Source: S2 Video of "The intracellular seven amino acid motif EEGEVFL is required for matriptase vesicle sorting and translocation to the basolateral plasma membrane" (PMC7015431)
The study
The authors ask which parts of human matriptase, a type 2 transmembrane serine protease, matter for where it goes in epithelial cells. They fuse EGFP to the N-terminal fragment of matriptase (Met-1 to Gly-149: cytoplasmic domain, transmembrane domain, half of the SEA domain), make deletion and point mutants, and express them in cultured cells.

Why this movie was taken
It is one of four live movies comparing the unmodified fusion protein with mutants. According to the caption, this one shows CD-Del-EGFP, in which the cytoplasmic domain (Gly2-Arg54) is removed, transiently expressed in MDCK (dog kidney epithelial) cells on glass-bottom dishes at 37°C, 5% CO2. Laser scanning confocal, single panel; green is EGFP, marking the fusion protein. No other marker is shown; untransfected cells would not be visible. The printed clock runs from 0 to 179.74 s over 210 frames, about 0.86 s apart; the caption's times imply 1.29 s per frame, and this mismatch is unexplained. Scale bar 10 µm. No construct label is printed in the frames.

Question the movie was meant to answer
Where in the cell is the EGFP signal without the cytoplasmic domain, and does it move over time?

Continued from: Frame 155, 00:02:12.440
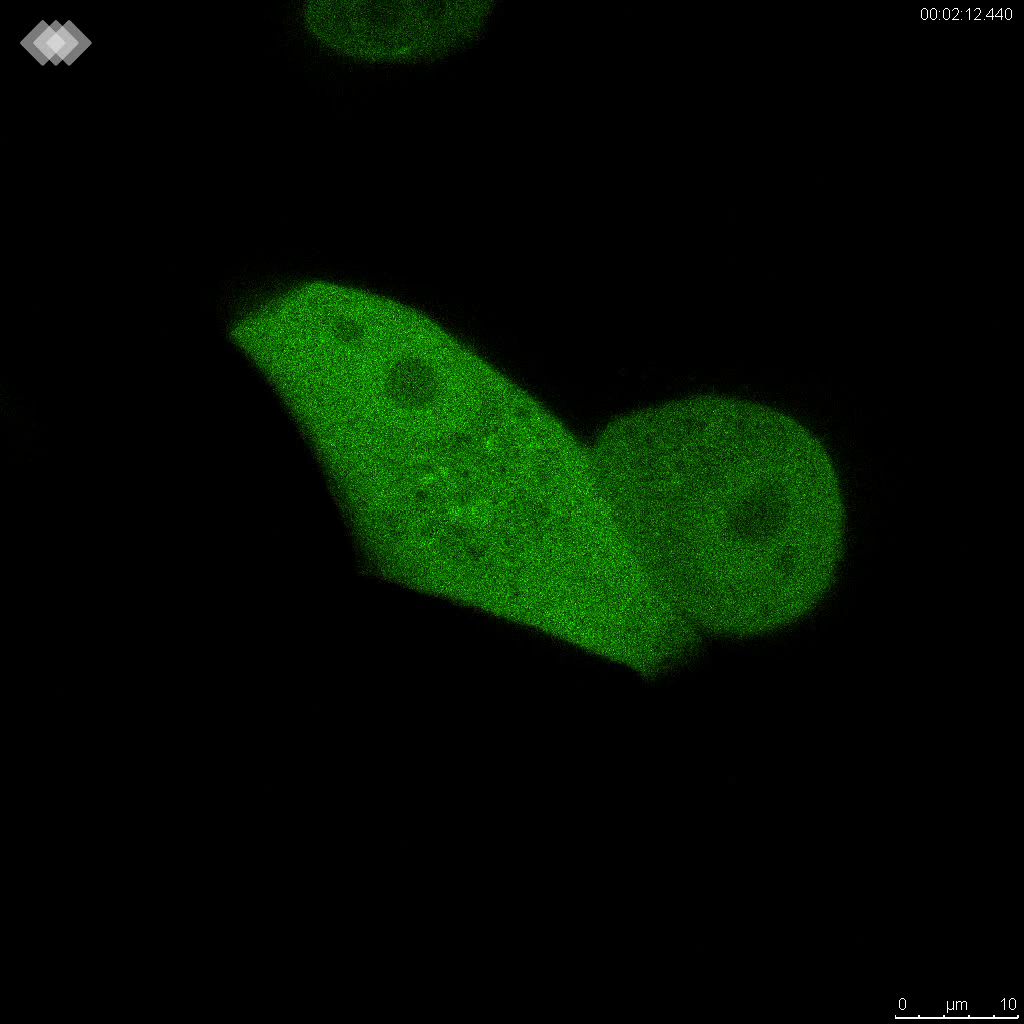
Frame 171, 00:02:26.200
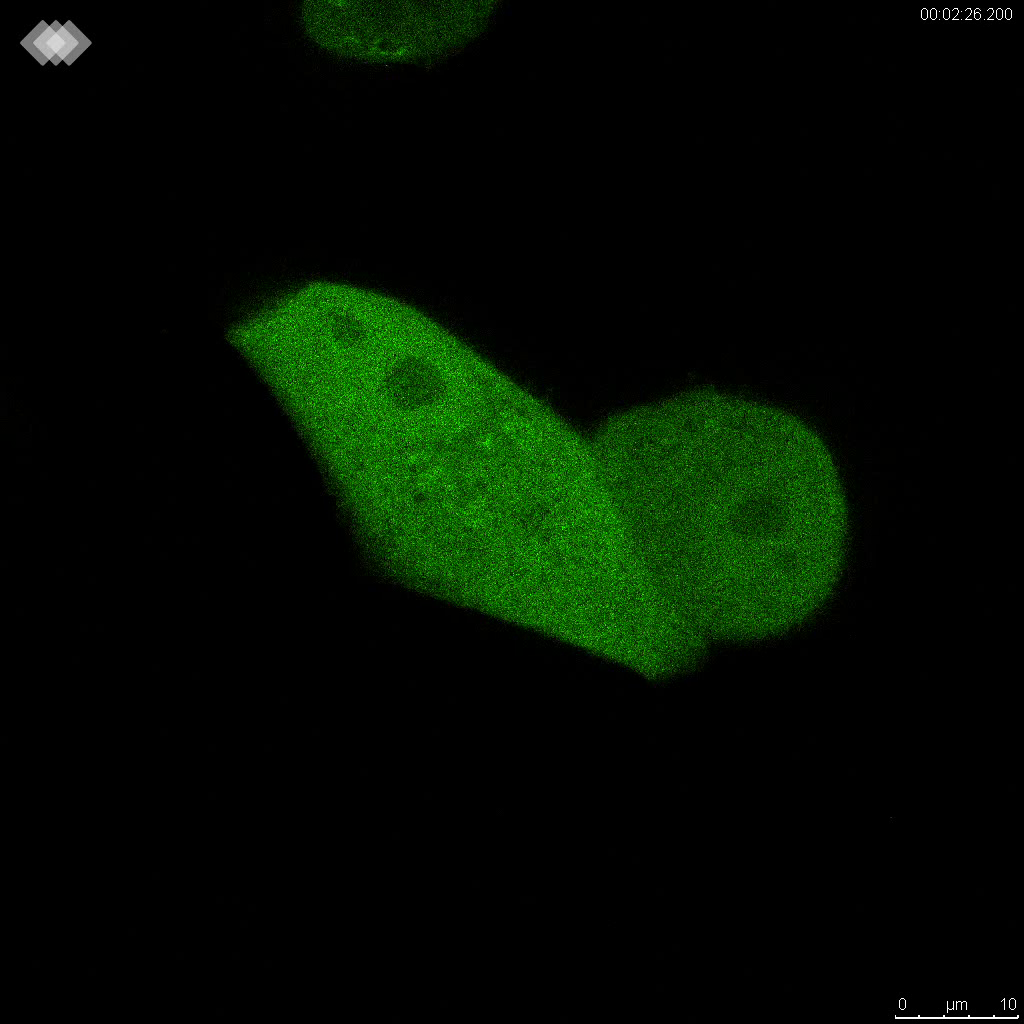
The truncated fusion's punctate pool becomes clearest in the third cell, where a bright streak just inside the edge is joined by further elements that curve around a dark spot of about 1 µm, with another bright patch deeper in. Specks lay along this edge at the start and then faded. The whole field now resembles the movie's first seconds again, so this is probably a lasting pool coming back into the focal plane rather than new delivery. The elements are discrete and set inward of the cell border, unlike a continuous membrane rim. Their curved form fits Golgi or endosomal membranes wrapping round another organelle, or a compartment with a dark core, better than compact aggregates.

In the elongated cell, the cluster loses its lower chain while a few specks persist near the nuclear border; none can be followed outward. The lower flank softens and the rounder neighbour's outline widens slightly, which fits continuing focus drift, though slight spreading is possible.

The nucleolus-like bodies persist within the EGFP-filled nucleus, so the dominant pool still looks soluble. The outer membrane and cell-cell contact remain unenriched.

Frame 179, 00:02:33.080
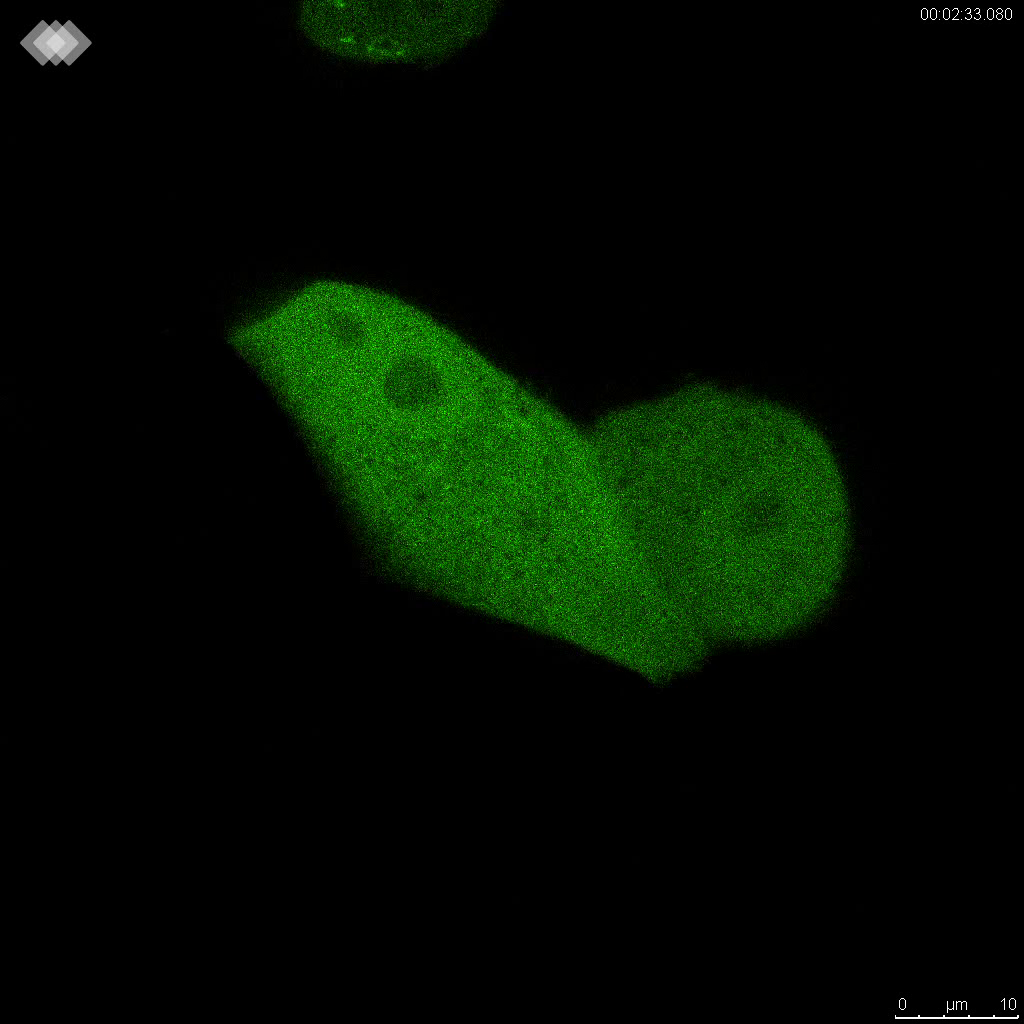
The truncated fusion's punctate pool shrinks in the elongated cell to a few specks, while most EGFP stays diffuse. One speck near the nuclear border and short streaks toward the neighbour are weaker but still at their old places, and none can be followed to the surface. Small EGFP-excluding bodies, probably vacuoles, lysosomes or mitochondria, become distinct through the same cytoplasm. In the rounder neighbour, the nucleolus-like body blurs as similar dark spots appear. The elongated cell's lower flank dims by about 15% while its nucleus hardly changes, so this is not general bleaching; the plane is probably still drifting and the specks need not have dispersed.

In the third cell, the bright elements sharpen into a ring-like arrangement about 3 µm across around a dark core, just inside the edge, with a separate speck beside it. If EGFP follows the SEA fragment, as the construct's name suggests, correctly inserted fusion would carry it in the lumen, so the ring is more easily a thin cisterna or tubule curving round another organelle than a simple filled vesicle. Its contrast may also benefit from this cell's weaker diffuse signal. No outer membrane or contact enrichment appears, so surface delivery remains undetected.

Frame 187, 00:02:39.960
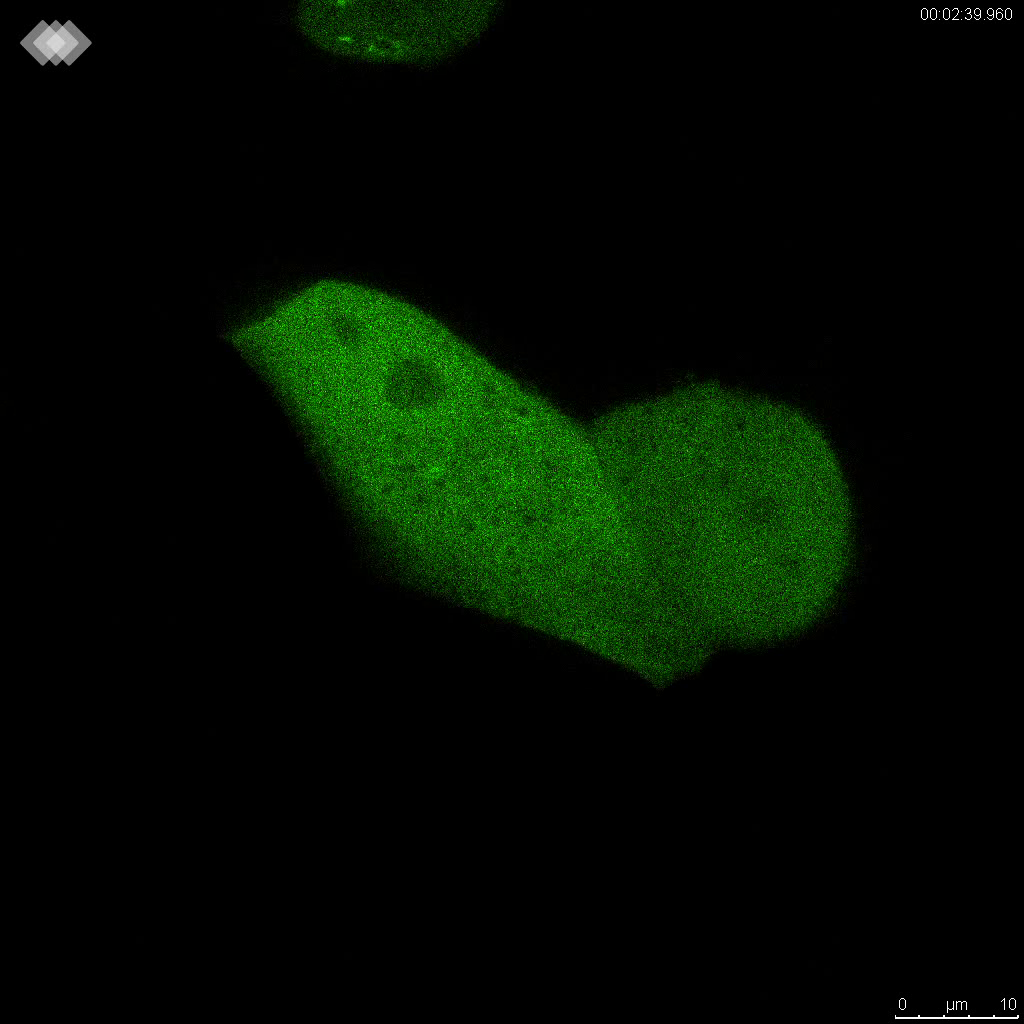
The truncated fusion's punctate pool is now mainly one bright speck beside the elongated cell's nucleus, which brightens and becomes the clearest of the group. It keeps its place to within a few tenths of a micron and does not move toward the edge. Such a fixed site fits a stable membrane element or an aggregate rather than a transport carrier, and its varying brightness is more easily explained by a drifting focal plane than by loss and refilling from the diffuse pool. Faint streaks toward the neighbour also persist, while the neighbour carries a weak thin streak of its own.

In the third cell, the ring around its dark core and the compact speck beside it stay just inside the edge, with only small changes in shape. Such near-stationary behaviour fits a tethered or resident organelle rather than carriers in directed transport.

The small EGFP-excluding bodies sharpen around the remaining speck while the neighbour's nucleolus-like body fades. The elongated cell's lower flank is now about a third dimmer than in its brightest frames, although the nuclear region and the third cell have hardly changed. That is consistent with the plane leaving the flank rather than with bleaching. The dominant EGFP pool still fills cytoplasm and nucleus, with no enrichment at the outer membrane or contact.

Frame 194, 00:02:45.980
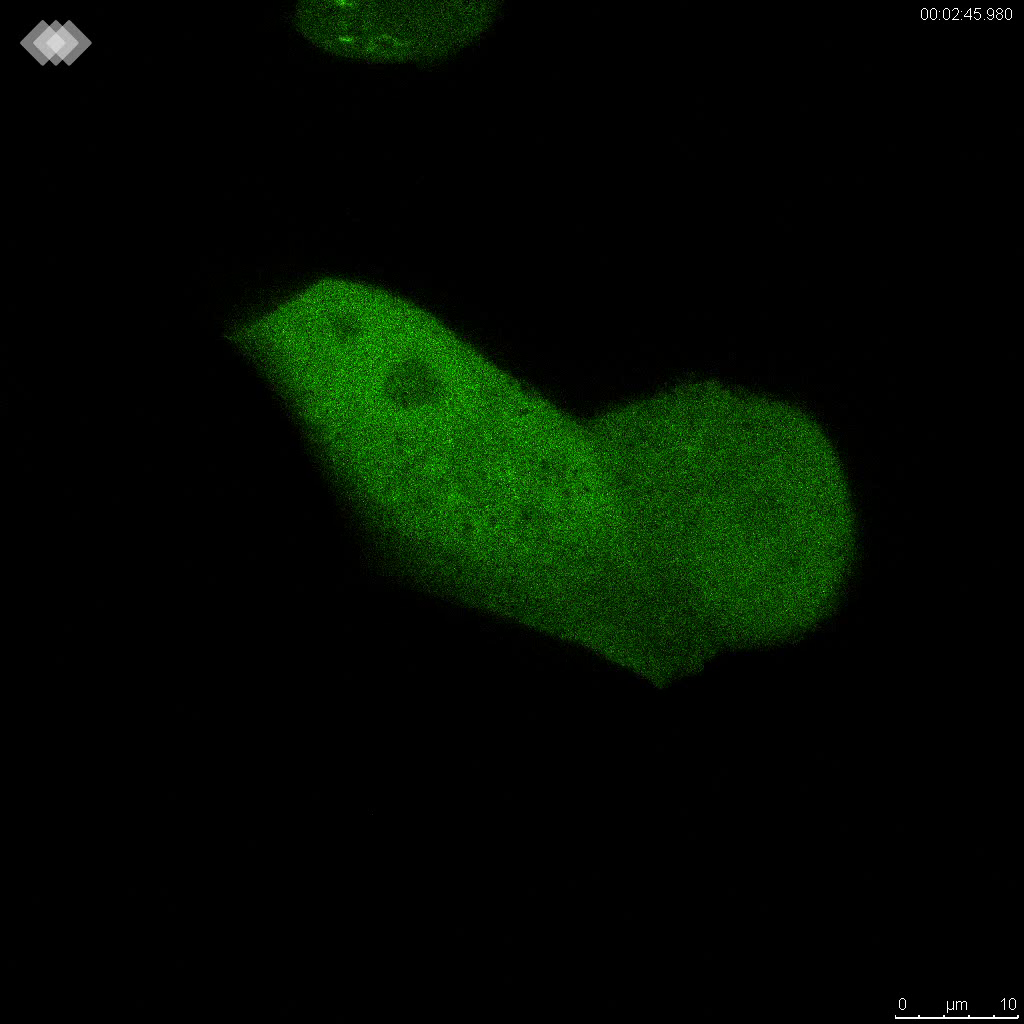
The truncated fusion's punctate pool fades without going anywhere. The clear speck beside the elongated cell's nucleus holds its site for several seconds, then blurs and weakens, with a fainter patch nearby, and none is traceable outward. Loss of sharpness at a fixed place points to a shifting focal plane more than to a structure breaking up. Drift is plain elsewhere: the elongated cell's lower flank has fallen to about half its earlier brightness, its border with its neighbour blurs, and the neighbour's nucleolus-like body fades almost completely. The nuclear region stays nearly as bright as before, so the flank's dimming is not general bleaching, and there is no sign that its EGFP has moved elsewhere.

That neighbour keeps a smooth, evenly filled zone, probably its nucleus, with a faint thin streak in the cytoplasm beside it. In the third cell, the curved elements around the dark core hold their places just inside the edge, and further specks become clearer toward the nucleus, which keeps membrane elements more likely than compact aggregates.

The dominant pool still fills cytoplasm and nucleus around the unchanged nucleolus-like bodies of the elongated cell, and no outer membrane or contact gains signal.

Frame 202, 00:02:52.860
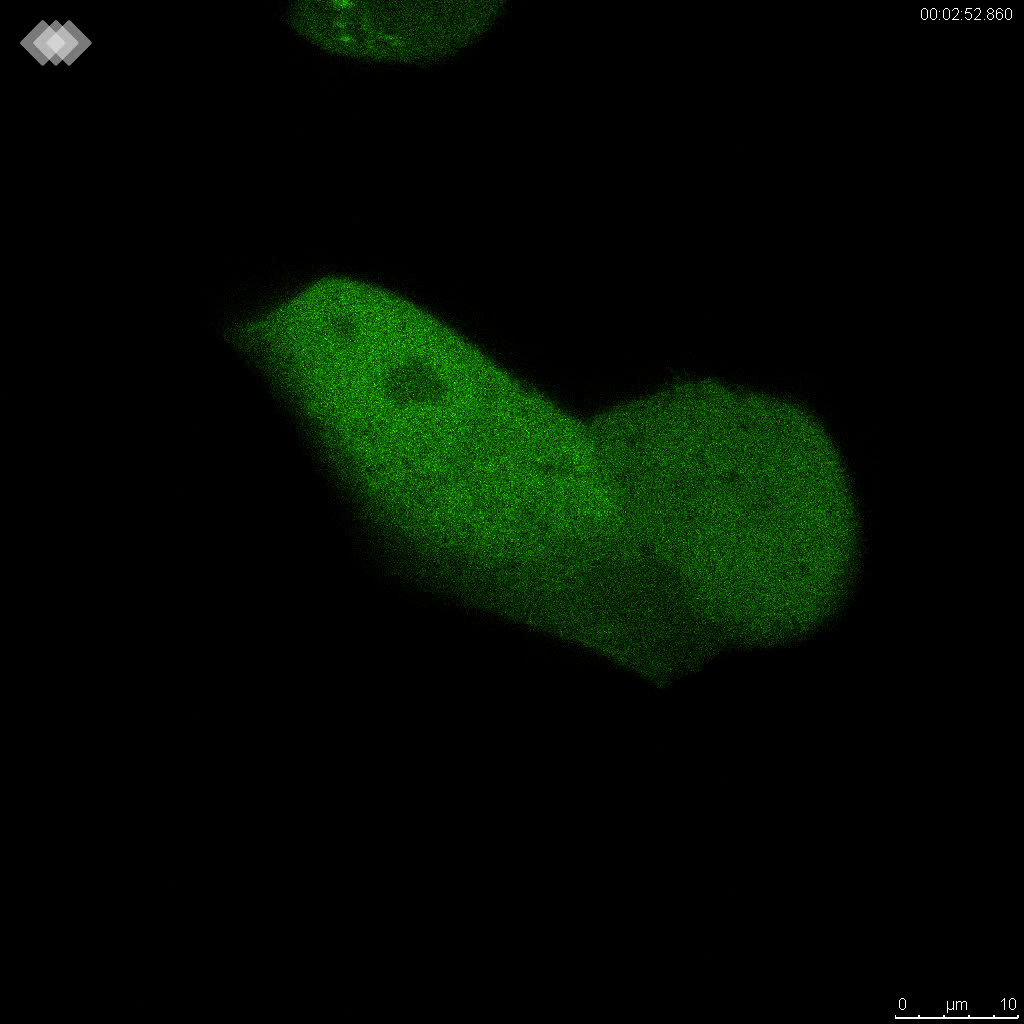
The truncated fusion's punctate pool becomes almost invisible in the elongated cell, while the diffuse pool still fills cytoplasm and nucleus. Its weak specks fade over several seconds without any moving outward, and some of the small EGFP-excluding bodies beside them lose contrast too. Bright and dark structures weakening together are better explained by focus drift than by dispersal or export of the specks. The nucleolus-like bodies remain.

The elongated cell's lower flank has now lost more than half of its signal, leaving the nuclear region as the bright part. In the rounder neighbour, the nucleolus-like body is nearly gone and small dark spots appear within the smooth zone I called nuclear, so the plane may now cut cytoplasm above or below the nucleus. This cell's outline has widened slightly. A plane moving up past a thin flank into a bulging neighbour, or down below a flank lifted from the glass into a spread neighbour, could each do this, so the direction of drift stays open.

In the third cell, the ring opens into short curved pieces just inside the edge, beside a column of bright specks extending deeper. Different parts of one membrane system coming into the plane would look like this. No outer membrane or contact gains signal.

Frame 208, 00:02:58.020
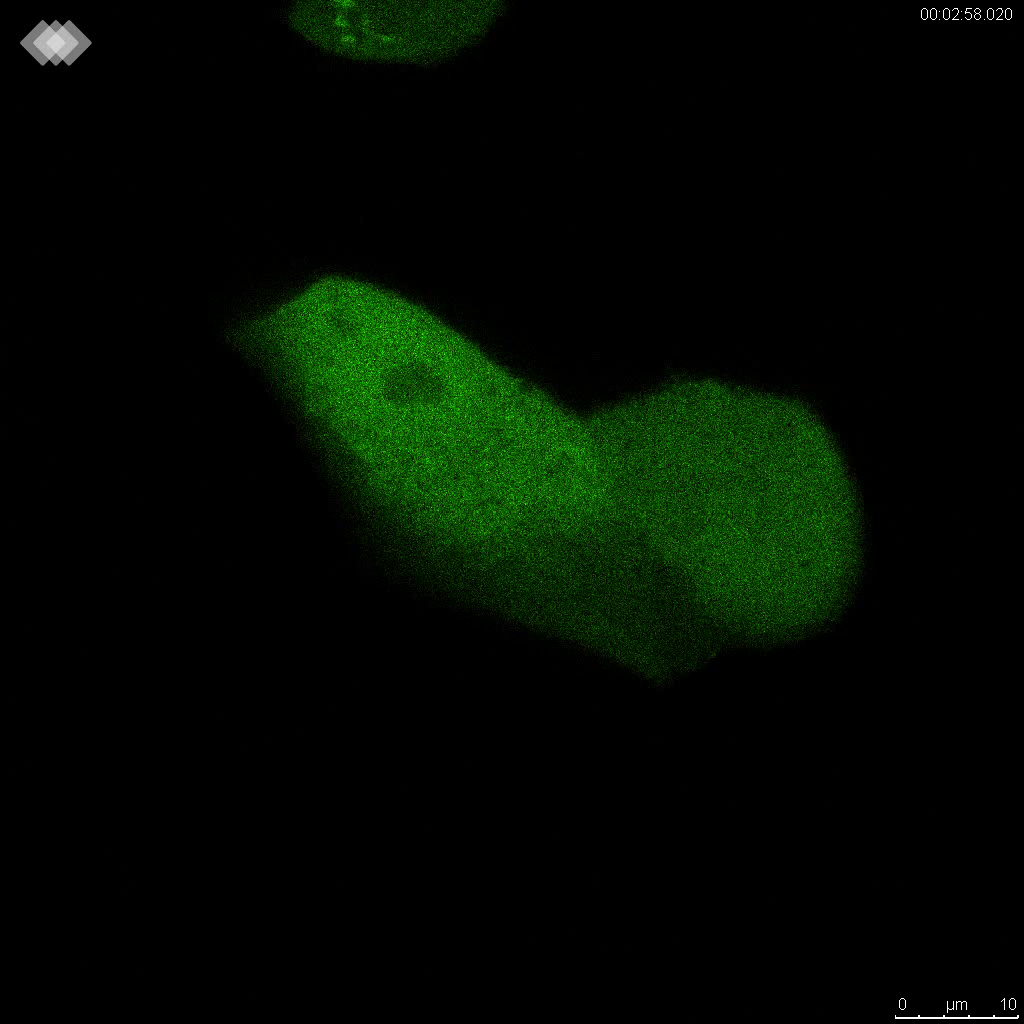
The truncated fusion changes little over these five seconds: its dominant pool still fills cytoplasm and nucleus around the steady nucleolus-like bodies of the elongated cell, and neither the outer membrane nor the contact gains signal. The punctate pool there stays at the edge of detection, with at most a faint speck where the cluster used to lie. The elongated cell's lower flank falls to about a third of its brightest level as the neighbour's outline stays wide, so focus drift probably continues.

In the third cell, the ring is no longer closed. A short streak remains just inside the edge, while brighter specks and an upright streak stand deeper in the cytoplasm. New pieces sharpen as others fade, with little displacement of any one, which fits an extended membrane system passing through the plane better than moving carriers; aggregates remain possible.

Across nearly three minutes, I see slow local change but no traceable directed transport. That fits a mostly soluble product without its normal membrane placement. However, ER-to-surface traffic usually takes tens of minutes, so the distribution is stronger evidence than the lack of delivery during the movie.

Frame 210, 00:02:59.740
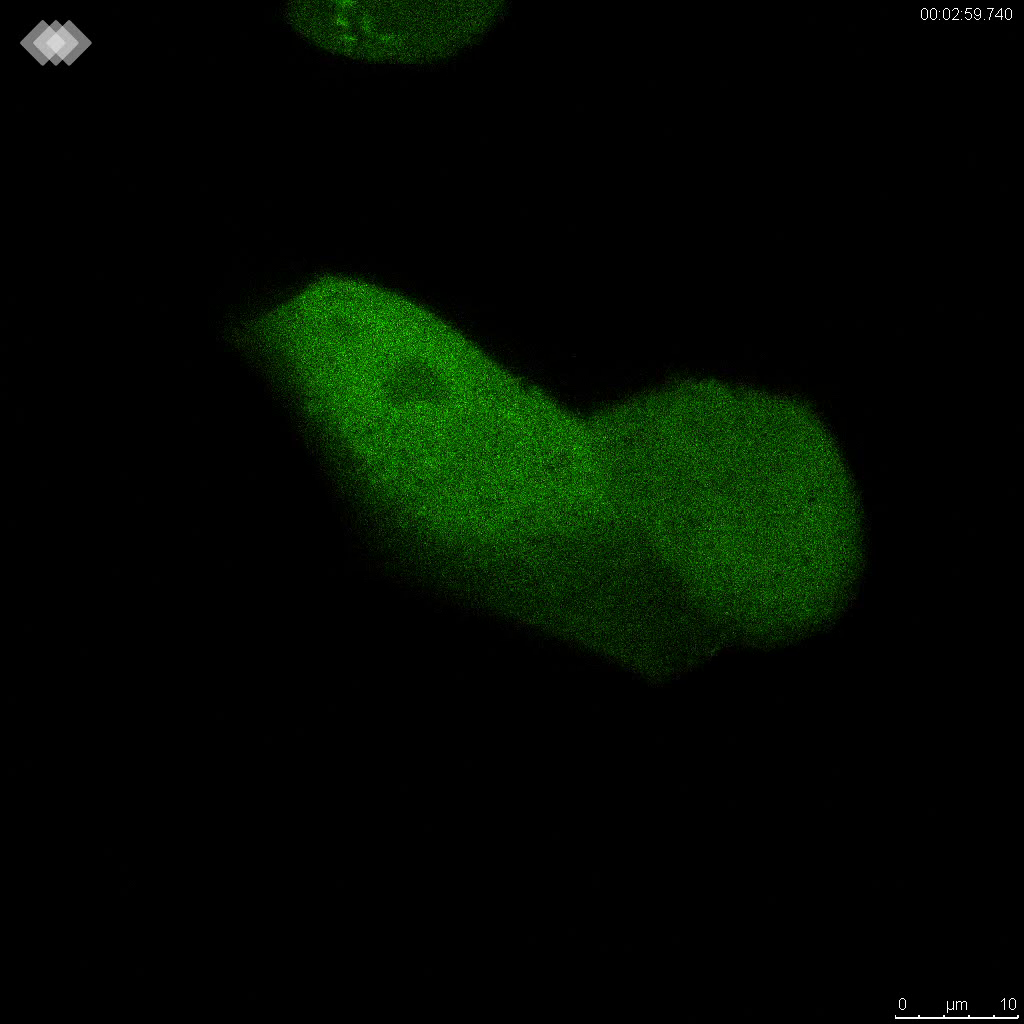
The truncated fusion does not visibly change in these last two seconds. Diffuse EGFP still fills the elongated cell's nuclear region and neighbouring cytoplasm around the larger nucleolus-like body. Its cluster is at the limit of detection, while the third cell's specks and short streaks stay just inside the edge and deeper in its cytoplasm, and no outer membrane or contact gains signal.

If EGFP follows the SEA fragment, normal type 2 insertion would put it in the ER lumen, out of reach of the nucleus. Diffuse and nuclear EGFP therefore points to product that never entered the ER, or returned to the cytosol; cleavage inside the lumen alone would not explain it. Removing the tail may disturb insertion, since charged residues within about 15 positions of a transmembrane segment guide its orientation in the membrane [PMC10456885]. Translation starting at a later methionine is another guess, because matriptase's in-frame methionines after the first lie beyond its membrane anchor [PMC13631575]; such a product would lack the anchor. Fractionation and immunoblotting could separate these possibilities.

